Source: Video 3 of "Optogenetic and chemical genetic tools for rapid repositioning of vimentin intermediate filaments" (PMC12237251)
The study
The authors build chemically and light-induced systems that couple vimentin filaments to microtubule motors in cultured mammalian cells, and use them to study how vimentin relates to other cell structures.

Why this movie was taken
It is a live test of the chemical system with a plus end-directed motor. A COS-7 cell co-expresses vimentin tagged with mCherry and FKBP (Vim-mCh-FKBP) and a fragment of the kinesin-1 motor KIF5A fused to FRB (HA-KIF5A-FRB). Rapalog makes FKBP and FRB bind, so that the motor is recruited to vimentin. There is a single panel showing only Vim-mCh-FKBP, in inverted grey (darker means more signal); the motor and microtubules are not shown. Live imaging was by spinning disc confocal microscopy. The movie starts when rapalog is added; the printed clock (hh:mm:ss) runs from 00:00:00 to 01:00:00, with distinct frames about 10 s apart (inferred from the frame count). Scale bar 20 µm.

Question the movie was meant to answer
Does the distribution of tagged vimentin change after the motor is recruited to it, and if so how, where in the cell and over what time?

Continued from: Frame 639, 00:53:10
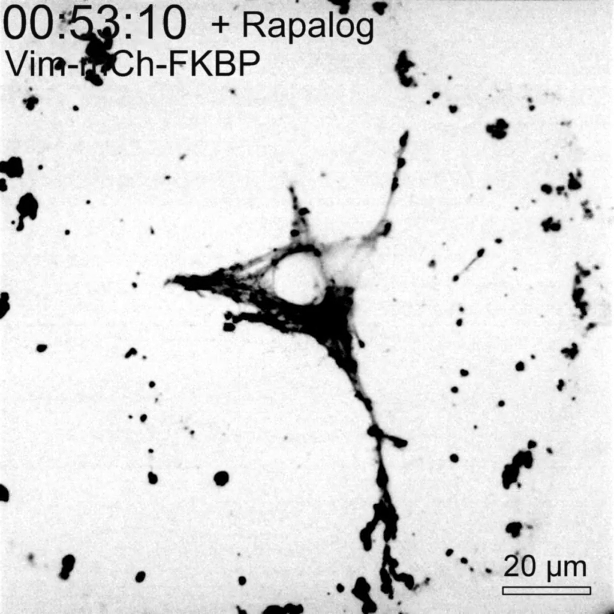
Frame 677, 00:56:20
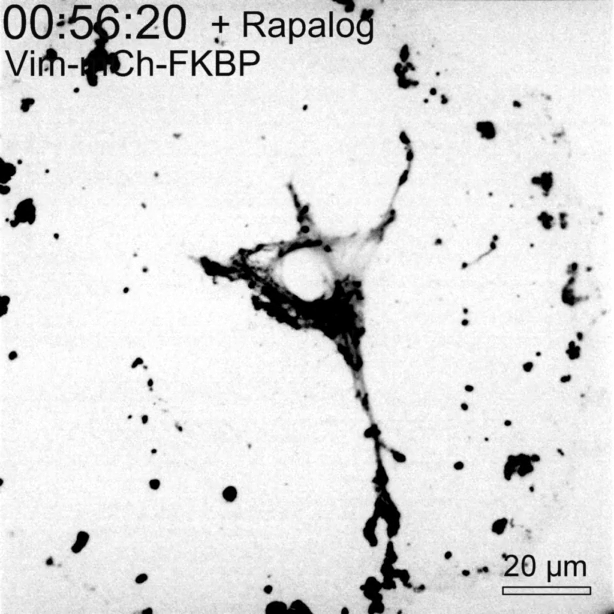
The vimentin core is drawing its free arms in, showing that motor recruitment does not hold every projection extended. The dense left arm retreats about 7 µm while the oval shifts only about 2 µm toward the upper right, so most of this is shortening. A faint thread still precedes its tip. Beneath it, the finger takes in the adjacent clump by about 54:20, shortens mainly after 55:20 and folds against the core by 56:20. Loss of outward hold plus internal tension, or opposing dynein, could explain this.

The lower cable's junction stays fixed. The upper-right cable bows sideways as its base moves about 3 µm toward a nearly stationary tip, so it has probably slackened and is not pulling the core.

Several right-hand marginal clumps move 2–3 µm inward and some bunch together, and one lower-left clump moves about 6 µm inward; local edge retraction is possible. The round interior clump now travels about 4 µm steadily outward, so its earlier immobility was not permanent anchorage.

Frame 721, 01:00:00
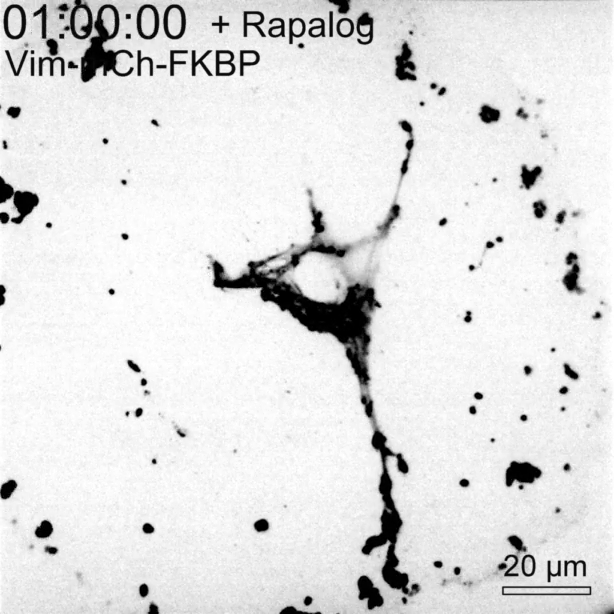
By one hour, kinesin recruitment has turned a continuous vimentin network into a compact core with two main cables, encircled by separate clumps mostly near the margin. The core still resists dispersal: it drifts about 3 µm away from the left margin, more than half of it in the last 80 seconds, while its left arm briefly extends, then retreats and folds into a hook. The fold suggests slack or sideways pull at the arm's end rather than steady outward tension.

The upper-right cable's tip advances about 2.5 µm and the cable lengthens, yet it stays bowed sideways by about 2 µm, so some outward pull has returned without drawing it straight. The lower cable's fork zips part-way shut and one limb folds sideways, so compaction continues there; the marginal clump that had touched its end draws apart again without taking a piece of the cable.

Untethered vimentin remains the most mobile. The round interior clump travels about 10 µm outward, quickening from roughly 35 to 60 nm/s, and its left neighbour moves as far. Some right-hand clumps still shift inward, so motors, local edge movement or dynein may compete there.

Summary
Vimentin forms an entangled network anchored to other cell structures. Rapalog should attach kinesin-1 motors throughout it and pull it toward microtubule plus ends, mostly at the cell edge. The network began as an extended, finely branched mesh. Opposite sides moved outward at a steady 15–30 nm/s from the first minute, and by 3:20 strands were merging into thicker bundles. By 14:30 the margin held dense knots, the interior was clearing, and cables linked the margin to a central core.

Links then failed at different times: cross-links and marginal chains at about 11–28 min, long tethers to the core at about 31–45 min. Freed vimentin condensed into clumps that typically moved at 10–25 nm/s, the fastest at 50–65. About two thirds moved outward until 30 min, but only half later, when many were at the edge or sliding along it. The core condensed around a clear oval about 10 µm across, crossed by strands at first and cleared by about 30 min, and drifted in changing directions. By one hour, a core with two main cables was surrounded by scattered clumps. Motor force had redistributed the weakly held vimentin but had not dispersed the core.

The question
Yes, the distribution changes strongly. Between 0:00 and 3:20 vimentin shifts outward and bundles, by 14:30 it is concentrated in marginal knots and a few cables, and by 28:30 much of the periphery is separate clumps. Visible signal more than about 50 µm from the cell centre rises from roughly one seventh of the total to about half by one hour, while a dense core remains.

The movie answers where and when clearly, but cause only partly. It shows one cell, without a pre-rapalog period, motor-free control, or view of motors or microtubules. Two companion recordings help: another cell with the same constructs kept its network for 10 min before rapalog and later sent clumps outward, and a minus end-directed motor drew vimentin inward instead. The fraction moved stays approximate, because total signal first rises about 1.7-fold and then falls, dense regions saturate, and fragments leave the field.

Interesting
The core resists an hour of pulling. In other work, nesprin-3 and plectin couple perinuclear vimentin to the nuclear envelope (PMC12989643); that, or simple entanglement, could hold it. Resistance is clear, its cause uncertain, and whether the oval is nuclear or another cleared central region is not shown. Labelling DNA and the centrosome and depleting either linker would test this.

Most cables thin, bead and part with little recoil. Even the clearest shift after a link was lost, at about 14:30–16:10, ran at a constant, motor-like pace. Filaments may slide apart within bundles, or be drawn out slowly enough to dissipate tension. I am moderately confident that recoil is usually small. Laser cutting and photoactivated stripes on cables could separate stored tension from sliding.

Freed pieces round up and move unequally: some travel at about 60 nm/s, others pause or move inward. One clump stalled for minutes, then travelled over 10 µm by the end. Motor load, local tracks, residual tethers or dynein could explain this. The variability is clear, the mechanism open. Co-imaging microtubules and motor, with and without dynein inhibition, would test it.

